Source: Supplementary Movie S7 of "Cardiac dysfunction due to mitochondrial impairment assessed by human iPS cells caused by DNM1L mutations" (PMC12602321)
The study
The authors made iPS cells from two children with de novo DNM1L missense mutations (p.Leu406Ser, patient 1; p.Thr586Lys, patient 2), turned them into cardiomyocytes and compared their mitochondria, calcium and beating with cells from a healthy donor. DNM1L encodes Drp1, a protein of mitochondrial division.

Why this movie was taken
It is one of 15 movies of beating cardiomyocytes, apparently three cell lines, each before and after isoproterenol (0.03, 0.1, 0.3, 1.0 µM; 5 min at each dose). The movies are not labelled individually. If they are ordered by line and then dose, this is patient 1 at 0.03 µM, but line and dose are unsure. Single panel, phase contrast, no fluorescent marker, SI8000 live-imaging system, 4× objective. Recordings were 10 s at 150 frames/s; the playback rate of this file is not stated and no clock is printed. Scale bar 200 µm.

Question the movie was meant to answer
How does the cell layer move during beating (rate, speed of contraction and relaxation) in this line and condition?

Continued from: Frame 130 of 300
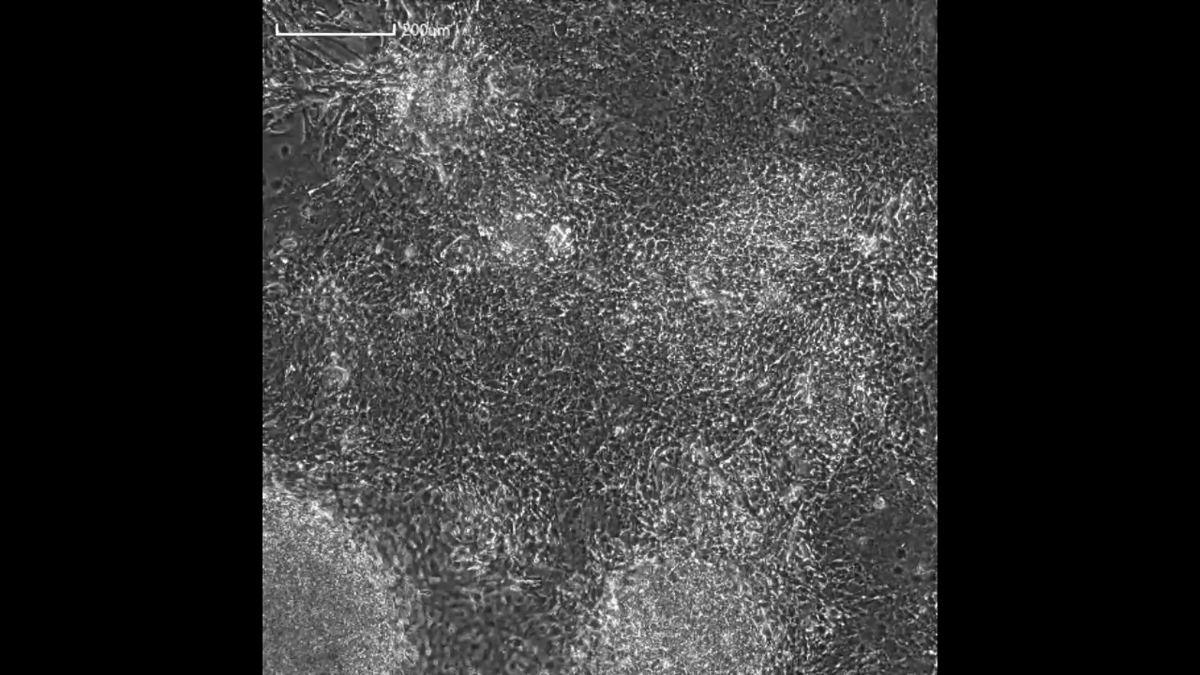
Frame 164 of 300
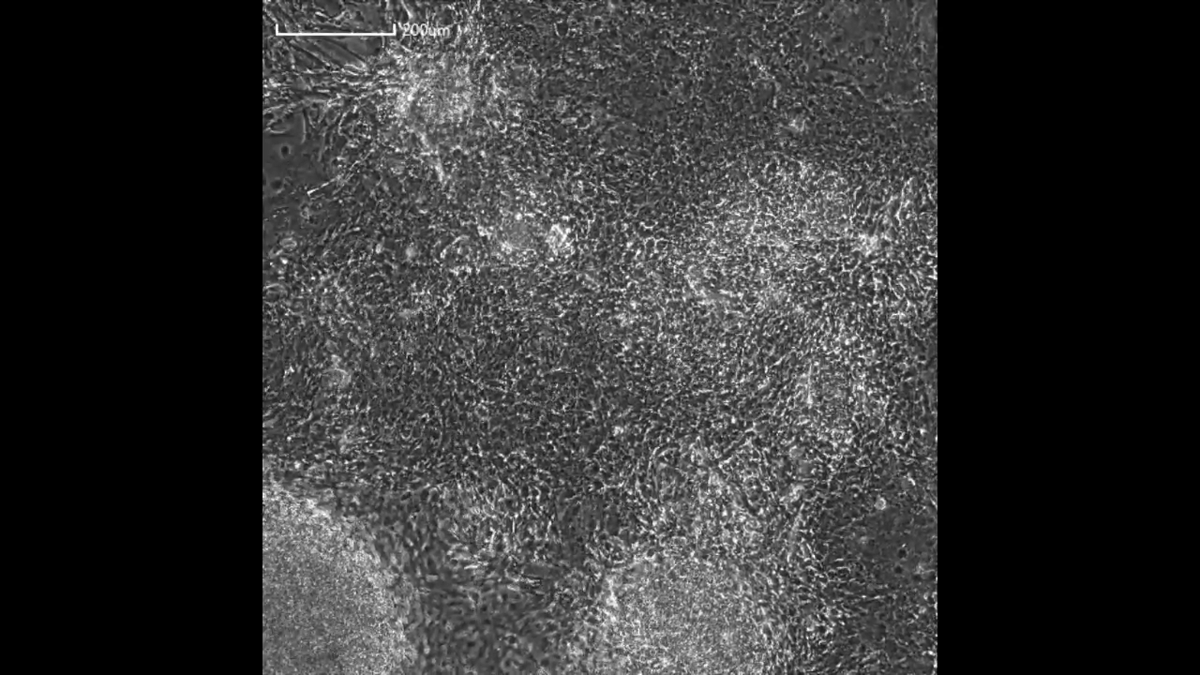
The sheet rests through frame 161 and starts its fourth beat at frame 162. By frame 164 cells between the mounds are more than 9 µm toward the cluster-side mound, that mound's neighbour is yielding by about 8 µm at its facing rim, the edge patch has moved about 6 µm and the cluster more than 3 µm. The interior of the cluster-side mound does not move, so the band of thin tissue beside it is compressed against its rim while the opposite rim is stretched.

Rest positions before this beat match those before the third one to well under half a micrometre, so the layer gains no residual shortening from beat to beat. That argues against diastolic calcium building up or ATP running low enough to cause contracture, though milder energy deficits would not show. Onsets at frames 8, 59, 111 and 162 give intervals of 51, 52 and 51 frames, still about 35 per minute if 300 frames span 10 s. Drp1 and isoproterenol effects stay unresolved.

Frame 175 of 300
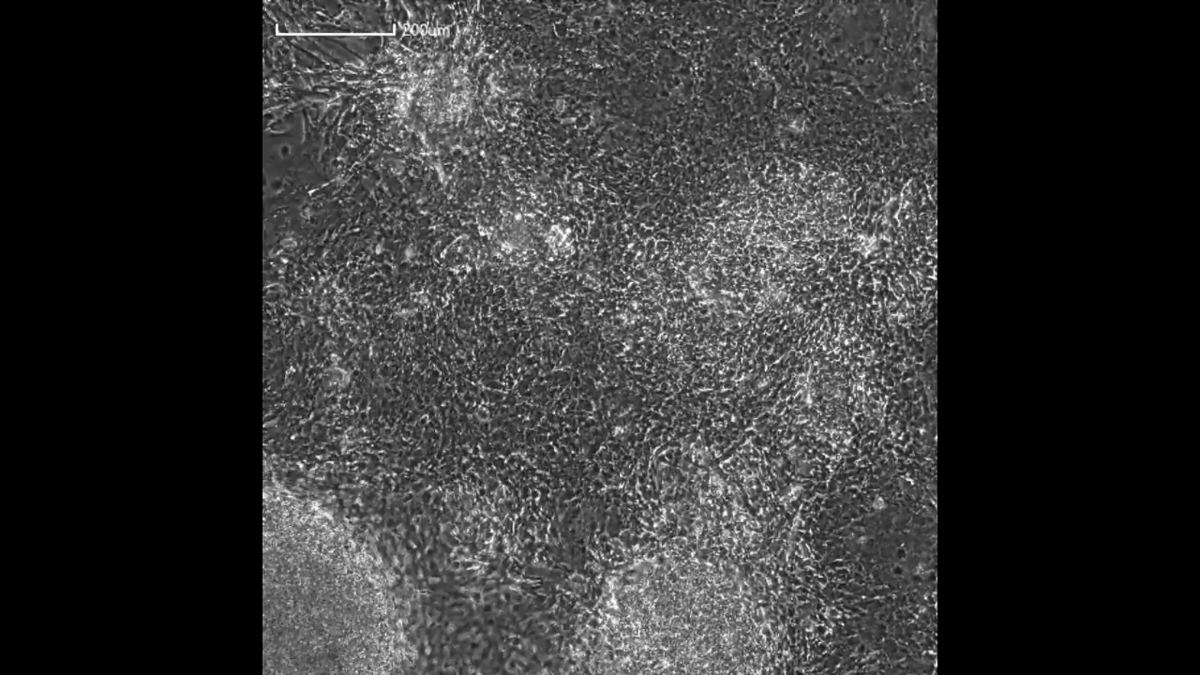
The sheet peaks and then relaxes in its fourth beat, with most of the displacement gone by frame 175. Cells between the mounds reach about 12 µm near frame 168, start back around frame 170 and are at about 3 µm by frame 175; the edge patch falls from 9.4 to 3 µm and the ridge of thicker tissue from almost 5 µm to under 1 µm. The change in texture above the cluster-side mound is cells returning, not a new onset.

Regions do not relax identically: the ridge and the cells near mid-layer are almost back while the edge patch and the band between the mounds still lag. Local differences in calcium removal could do this, as could the way stretched neighbours recoil against one another. The shape of the beat matches the previous ones, with a hold near peak and a slower return. If 300 frames span 10 s, half the displacement is lost about 0.4 s after onset. This does not identify a Drp1 or isoproterenol effect.

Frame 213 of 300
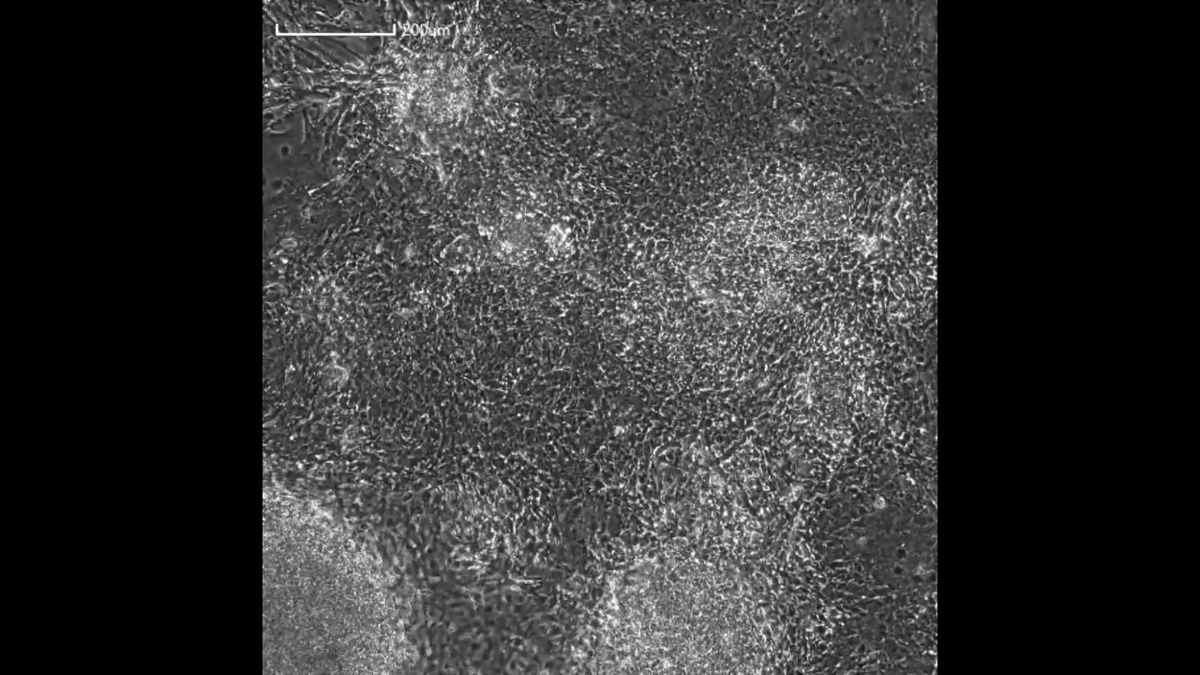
The sheet finishes relaxing by about frame 178, rests through frame 212 and is just starting its fifth beat at frame 213. This frame catches the very beginning: cells between the mounds and those of the cluster have moved only about 1 µm, while the edge patch and the bright mid-layer cells are still in place. Those two regions also trail by about half a frame to one frame in the other beats, some 15–40 ms if 300 frames span 10 s. Conduction delay could contribute, but soft tissue that must first take up slack, or a region pulled in two directions, would also start late.

Through the pause cells keep their rest positions to within a few tenths of a micrometre, with no local twitch, so cross-bridges are presumably mostly detached until the next trigger. The interval from frame 162 is again 51 frames, about 1.7 s or 35 per minute. Isoproterenol would normally favour earlier firing, but without a baseline neither the drug nor Drp1 can be judged.

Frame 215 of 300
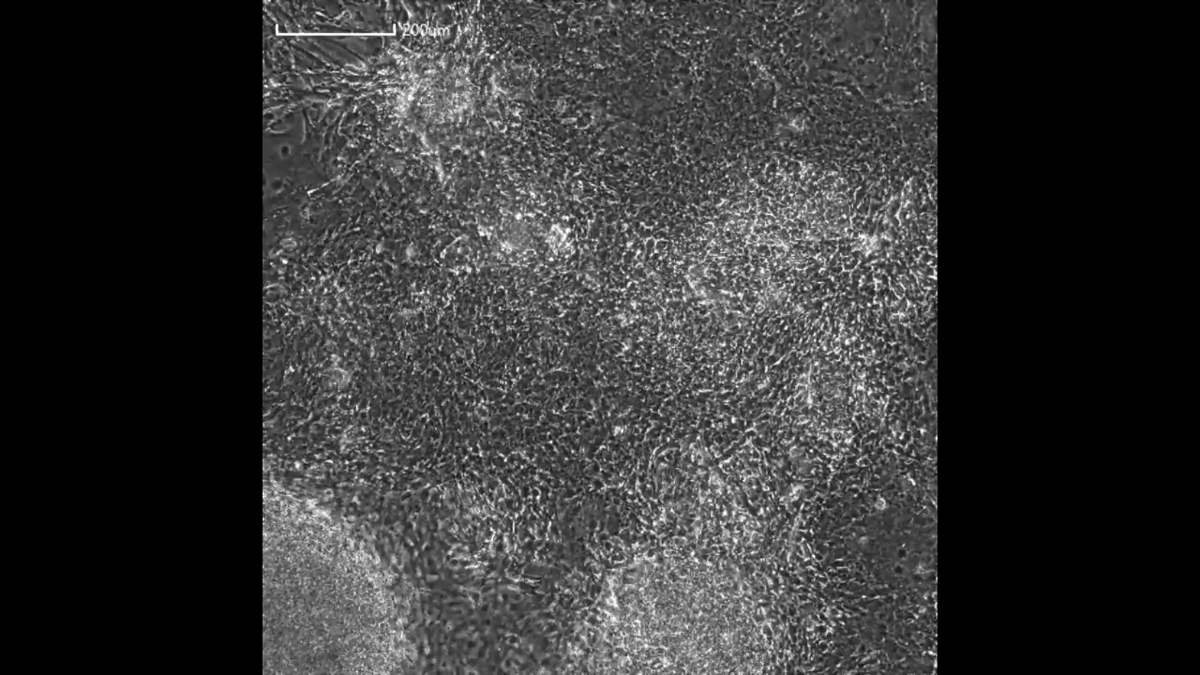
The sheet is in the fastest phase of its fifth contraction. Between frames 213 and 215 cells between the mounds go from about 1 to 8.5 µm of displacement toward the cluster-side mound, the opposite rim from 1 to nearly 8 µm, the edge patch from rest to almost 6 µm and the cluster from 1 to over 3 µm. Bright mid-layer cells have moved under 1 µm, and the mound interior not at all. The field-averaged speed at this point is near 30 µm/s if 300 frames span 10 s.

Such a broad, sudden change fits an action potential crossing gap junctions and calcium engaging cross-bridges almost together. Speed in this phase depends on how quickly calcium rises and cross-bridges cycle, and on the load from stretched neighbours. The file shows only a few frames of the upstroke, so this peak speed is probably underestimated, and it cannot separate Drp1 from isoproterenol effects.

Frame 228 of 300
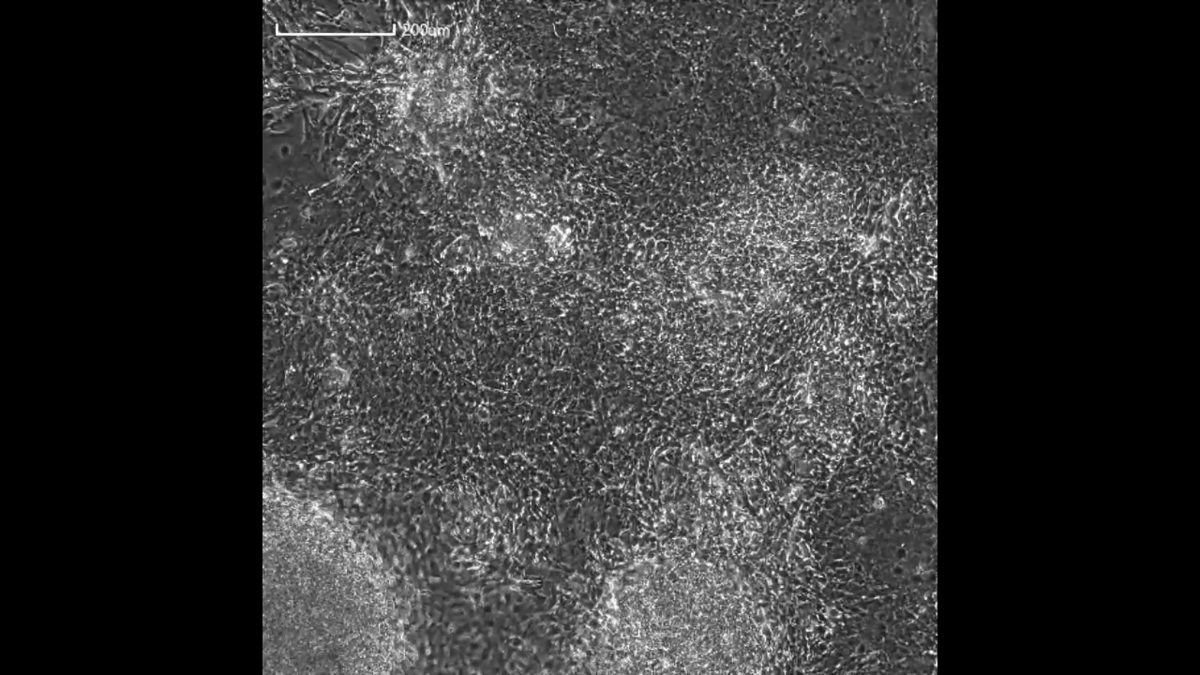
The sheet completes its fifth contraction and is near the end of relaxation by frame 228. Cells between the mounds peak at 12 µm near frame 219, begin to return around frame 222, pass 5 µm at frame 224 and are at 2 µm by frame 228. The edge patch is also at about 2 µm, while the cluster is within 1 µm and the ridge and mid-layer cells are essentially home. The small shared shift at frame 228 is the tail of this return, not a new onset.

The hold from about frame 216 to 221 suits a plateau of calcium entry, and the slower return suits pump- and exchanger-driven calcium removal plus recoil. Peak displacement matches the earlier beats closely, so neither fatigue nor build-up of force is visible over about 7 s of beating, if 300 frames span 10 s. Steady performance at this slow pace is compatible with adequate ATP supply here, but does not test energy reserve or separate Drp1 from isoproterenol.

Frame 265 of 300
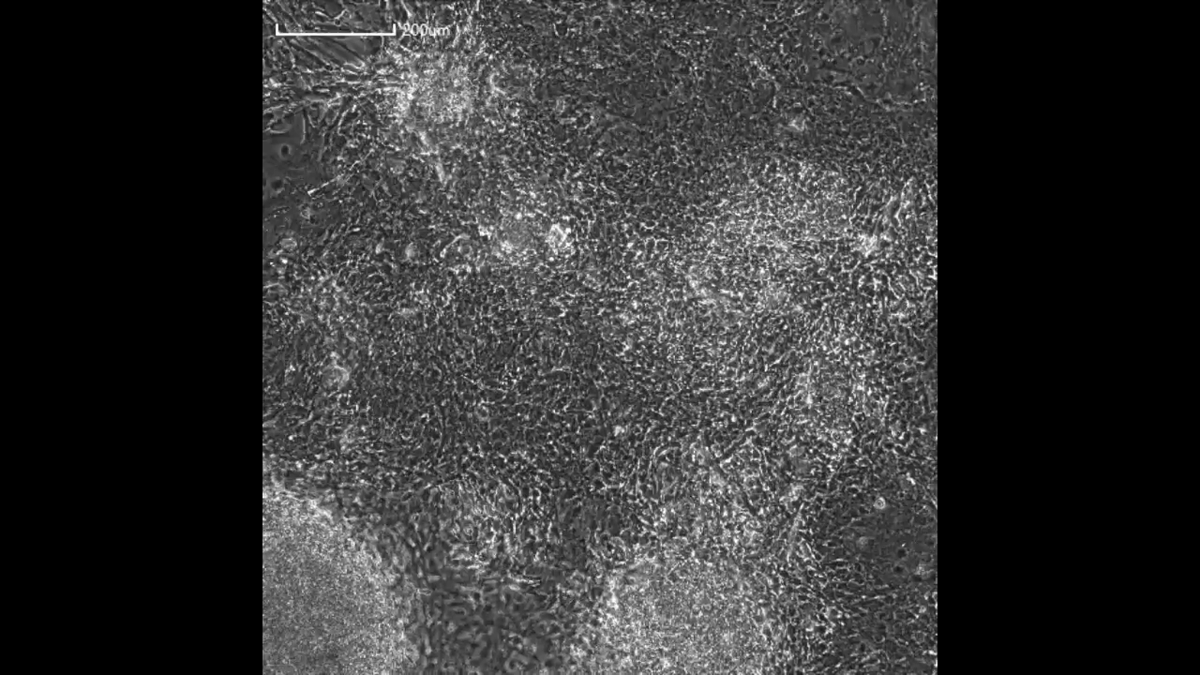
The sheet finishes relaxing by about frame 230, rests through frame 264 and starts its sixth beat at frame 265. Cells between the mounds have then moved nearly 4 µm, the facing rim of the other mound 3 µm, and the cluster and edge patch about 1.5 µm. During the pause every region holds its place; the texture change at frame 251 comes with no displacement and is a video refresh, so it is not a beat.

The rest position is the same as before the earlier beats to within a few tenths of a micrometre. The lack of creeping shortening argues against diastolic calcium building up or ATP running low enough to cause contracture, though milder energy deficits would not show.

The interval from frame 213 is 52 frames, again about 1.7 s or 35 per minute if 300 frames span 10 s. The even rhythm points to a stable pacemaker rather than failed firing or conduction block, without implicating Drp1 or isoproterenol.

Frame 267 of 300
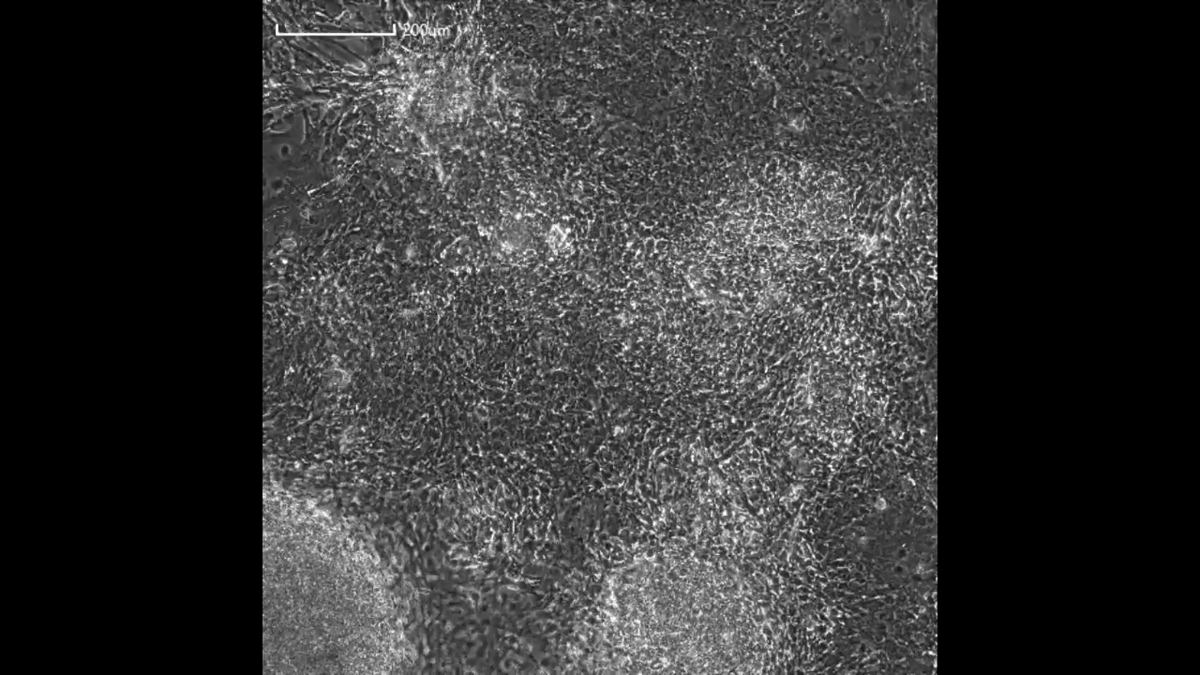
The sheet is shortening rapidly in its sixth beat. From frame 265 to 267 cells between the mounds go from under 4 to over 9 µm toward the cluster-side mound, the opposite rim from 3 to more than 8 µm, the edge patch from 1.5 to over 6 µm and the cluster to 3.5 µm. Bright mid-layer cells and the strand tip move only 1–2 µm, and the interior of the cluster-side mound not at all. This suits near-synchronous shortening of coupled myocytes, with thick or anchored tissue resisting and softer tissue being dragged.

Onsets now stand at frames 8, 59, 111, 162, 213 and 265, so the five intervals are all 51 or 52 frames. If 300 frames span 10 s, that is 1.71 s per beat, about 35 per minute, with variation no larger than the frame spacing. So steady a rhythm is probably set by one dominant pacemaker with reliable conduction into this field. Drp1 and isoproterenol effects remain unresolved.

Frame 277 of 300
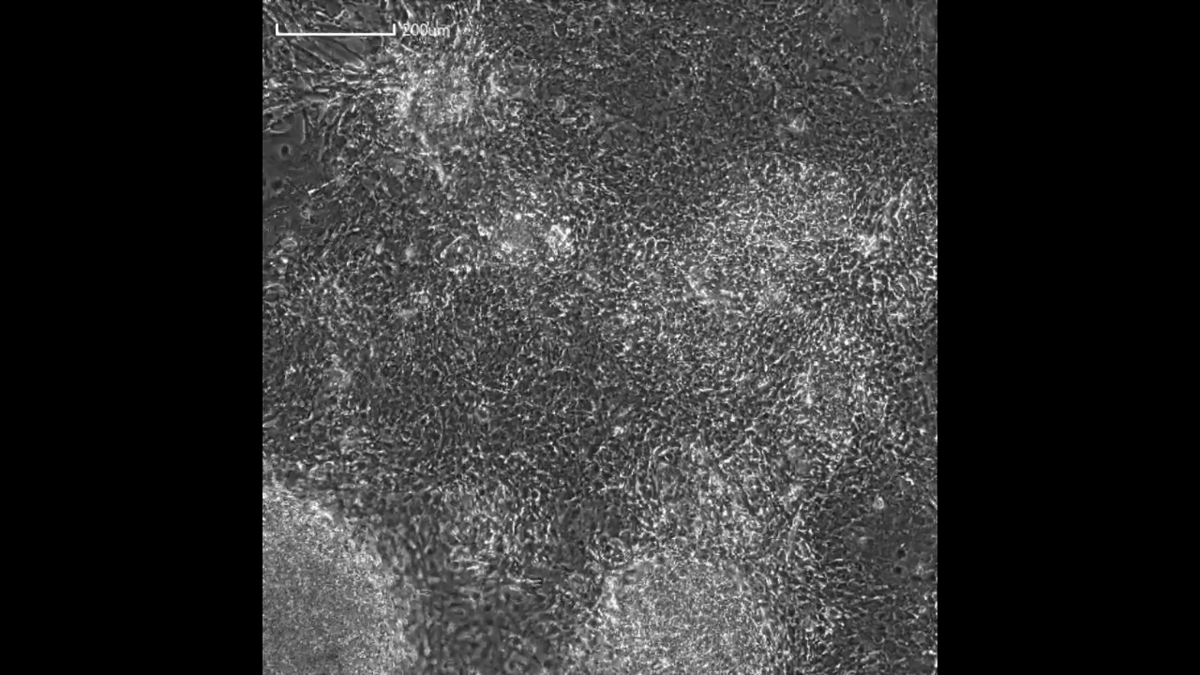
The sheet completes its sixth shortening, holds it briefly and is about half relaxed by frame 277. Cells between the mounds go from about 9 µm at frame 267 to 12 µm at frames 270–272, start back at frame 273 and are at 3.5 µm by frame 277. The edge patch drops from about 9 to 5 µm and the cluster from 4.6 to 1.7 µm. The rim of the cluster-side mound, drawn in by about 3 µm, is back to about 1 µm; only its interior stays anchored.

The hold fits the action-potential plateau, when L-type calcium entry keeps cross-bridges cycling. The return then fits calcium removal by SERCA and the sodium–calcium exchanger, with elastic recoil.

If 300 frames span 10 s, relaxation starts about 0.3 s after onset and is half done at about 0.4 s. The retreat peaks near 11 µm/s averaged over the field, against about 27 µm/s for shortening. Slow calcium removal or a long action potential could each contribute; neither Drp1 nor isoproterenol can be assigned.

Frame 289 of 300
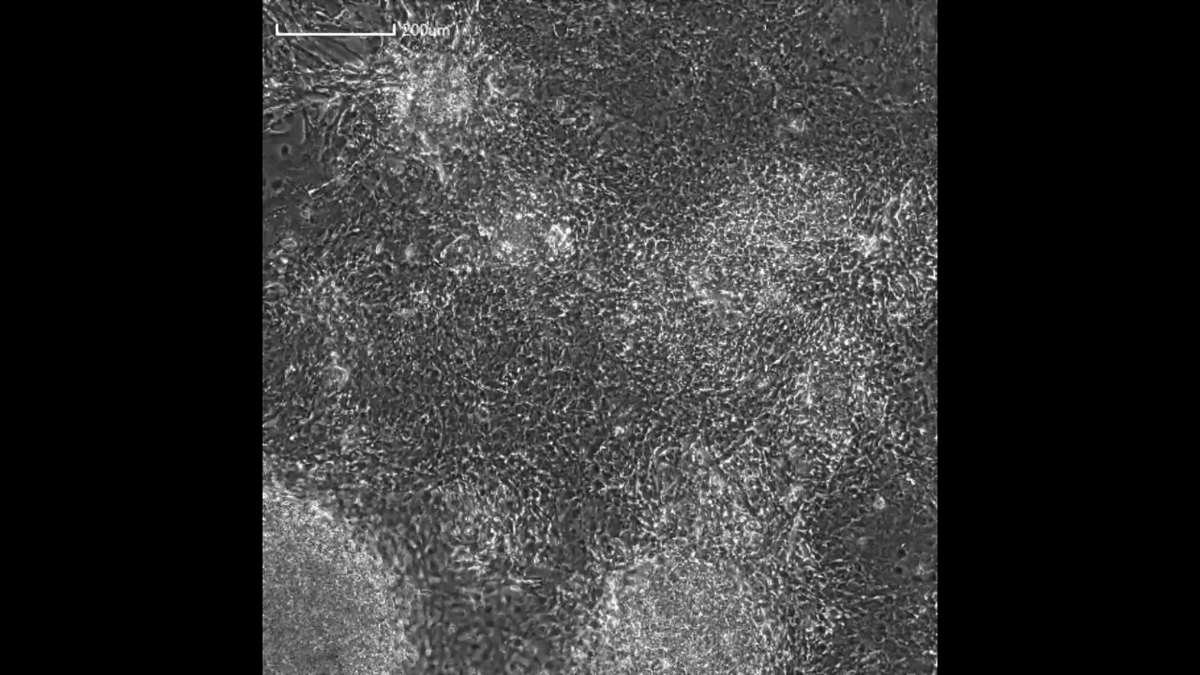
The sheet finishes relaxing and is back in diastole by frame 289. Cells between the mounds return from 3.5 µm at frame 277 to about 0.5 µm by frame 285 and stay there; the edge patch goes from about 5 to 0.4 µm, and the ring-shaped cell regains its outline as the surrounding tissue recoils. No further contraction or local twitching follows.

This fits falling cytosolic calcium, cross-bridge detachment and passive recoil to resting shape. The rest position agrees with that before earlier beats to within about half a micrometre, so six contractions have left no measurable residual shortening.

If 300 frames span 10 s, nine-tenths of the displacement is gone about 0.6 s after onset, by about frame 283, and the remaining fraction fades over the next few tenths of a second. Slow diastolic depolarisation has probably resumed; at the 51-frame spacing the next beat would fall near frame 316, after the movie ends. A Drp1 or isoproterenol effect on relaxation would need matched controls.

